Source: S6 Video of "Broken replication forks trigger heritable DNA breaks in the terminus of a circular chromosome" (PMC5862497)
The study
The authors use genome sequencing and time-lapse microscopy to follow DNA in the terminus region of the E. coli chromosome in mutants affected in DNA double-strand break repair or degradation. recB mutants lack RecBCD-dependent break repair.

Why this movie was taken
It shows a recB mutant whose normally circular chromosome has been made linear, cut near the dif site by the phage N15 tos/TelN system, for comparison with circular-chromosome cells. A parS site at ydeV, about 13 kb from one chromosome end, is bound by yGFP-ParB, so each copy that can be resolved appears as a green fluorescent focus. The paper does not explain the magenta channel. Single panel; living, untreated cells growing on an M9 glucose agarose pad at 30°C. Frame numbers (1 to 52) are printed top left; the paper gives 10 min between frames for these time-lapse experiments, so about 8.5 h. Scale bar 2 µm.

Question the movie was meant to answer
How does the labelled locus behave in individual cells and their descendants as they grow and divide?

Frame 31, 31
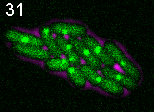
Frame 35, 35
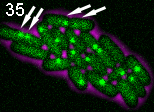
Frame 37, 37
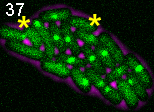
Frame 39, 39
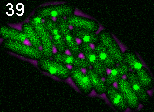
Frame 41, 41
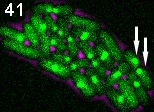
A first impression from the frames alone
Losses may come in two forms: one focus before division, or two foci before one disappears. Seen: before the losses at about 9, 32 and 33 only one clear ParB focus was resolved, and the septum formed to one side of it. In the left-edge cell two foci were resolved at 34-35, then one daughter was diffuse by 37. The authors also place paired arrows on the top cell at 35, although only one spot there is compact. Inference: the one-focus cases fit a fork that broke before copying ydeV. The two-focus case fits loss of an already copied end, or both copies passing to one daughter. A linear chromosome has no closed terminus for the septum to shear, so loss after copying would need another explanation. Two unresolved sister copies could make the first class look unreplicated.

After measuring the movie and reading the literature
Two labelled DNA copies before one loss
In 1 of 4 marked losses in bacteria with a linear chromosome, two spots of a DNA-end label were resolved before one daughter cell lost it, but ordinary divisions often show only one spot too, so the movie cannot sort losses into two kinds.

What speaks against the finding comes first. The reader sorted losses by whether one or two foci are seen before division. That sorting does not work at 10-min intervals. In 3 of 5 normal divisions in this movie, where both daughters kept a focus and the end must therefore have been copied, I saw one focus until the division frame. A loss preceded by one focus is thus not shown to be a loss of an uncopied end.

What survives is narrower. In 1 of 4 starred losses, the left-edge cell, two near-equal spots are resolved at 34 and 35, their separation growing from about 0.3 to 0.6 um. Their ratios (0.82-0.91) exceed the largest in a focus-less cell (0.71), and the two starred focus-less daughters from 37 stay below that cutoff. From 37 one daughter has a focus and one has none. The top cell's second spot is borderline, the far-right cell has one, and the first losing cell has mostly one with a faint second at frame 4. The loss at about 32 is not one the authors list.

Even the left cell is not settled. I looked for the septum between the two spots and found no clear notch before 37, when the remaining focus sits at it. Brightness gives conflicting answers about whether the surviving daughter holds one copy or two. Copying of ydeV is likely, about 70%; destruction of one copy is about 35%; joint inheritance is about 25%.

The paper matters here in two ways. Its text says duplication before loss was not observed in linear cells, and its S6 Fig explains why. Its own movies carry paired arrows before losses in S6 and S7, so text and annotation disagree. But its Fig 8 supports the text: with division blocked, linear recB filaments lack foci in stretches while the others segregate well, as an uncopied end predicts.

The reader's claim that a linear chromosome has nothing closed to shear is incomplete, because replicated ends are joined until TelN acts. That junction being cut is untested and disfavoured by Fig 8. The Table 3 difference between ydeV and gusC (20.7 against 10.5%) is a hint of end-confined loss, with several other explanations.

The nearest opened paper, PMC5638614, already reports two foci before loss on circular chromosomes. New is one linear-chromosome cell and the text-annotation mismatch. Two kinds of loss are not established; a second locus and 1-2 min imaging would be needed.

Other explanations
1. Both copies inherited by the left daughter (25%). For: at 37 the remaining focus is at the notch; keeper fit amplitude is higher. Against: integrated brightness is not doubled; one focus by eye through 46.
2. One copy with a split ParB cluster (30%). For: elongated single foci occur (S7 frame 6, ratio 0.77, in the keeper just after division). Against: two consecutive frames and growing separation.
3. Second copy present but out of focus (10%). For: S6 frame 5 and S7 frame 4 lose all clear foci briefly. Against: the daughter stays below cutoff for 9 frames, about 90 min.
Across all 4 losses, as alternatives to two real classes (20%):
4. Every loss is of an uncopied end, as the text says (45%). For: authors' statement; far-right cell; cephalexin filaments of this strain lack foci, with the rest well segregated, even with division blocked (Fig 8C,D). Against: left cell.
5. Every loss follows copying, sisters often unresolved (15%). For: 3 of 5 normal divisions show one focus; authors' paired arrows. Against: Fig 8C.
Undecided remainder, about 20%.

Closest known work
Nearest opened: PMC5638614 (2017, same group; passages read): on circular recB chromosomes a focus is lost at division after two foci are seen 'most of the time'. Same sequence; differs in chromosome form and heritability.
PMC5862497 (source, opened): same movie; text denies duplication before loss in linear cells, annotation implies it.
What is left as new: one measured linear-chromosome cell with two resolved foci before a loss, and the mismatch between text and annotation.
PMC12624138 (TelN protects hairpin ends) and PMC5391129, PMC3140498 (late terminus segregation): search abstracts only, not opened.

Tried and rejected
One focus as a sign of an uncopied locus: rejected by 3 of 5 normal divisions. Septal notch at 34-36 by edge and width measurement: none clear, so my earlier statement that the second spot lay on the losing side is withdrawn to 'suggested by eye'. Brightness as copy number: conflicting. BIC alone: favours a second spot in nearly every frame. Second left spot as a neighbour's focus: rejected, it is inside the cell outline. Whole-frame dimming at 36-37: rejected (103.5, 101.0). Septum-cut junction as leading mechanism: demoted by Fig 8.

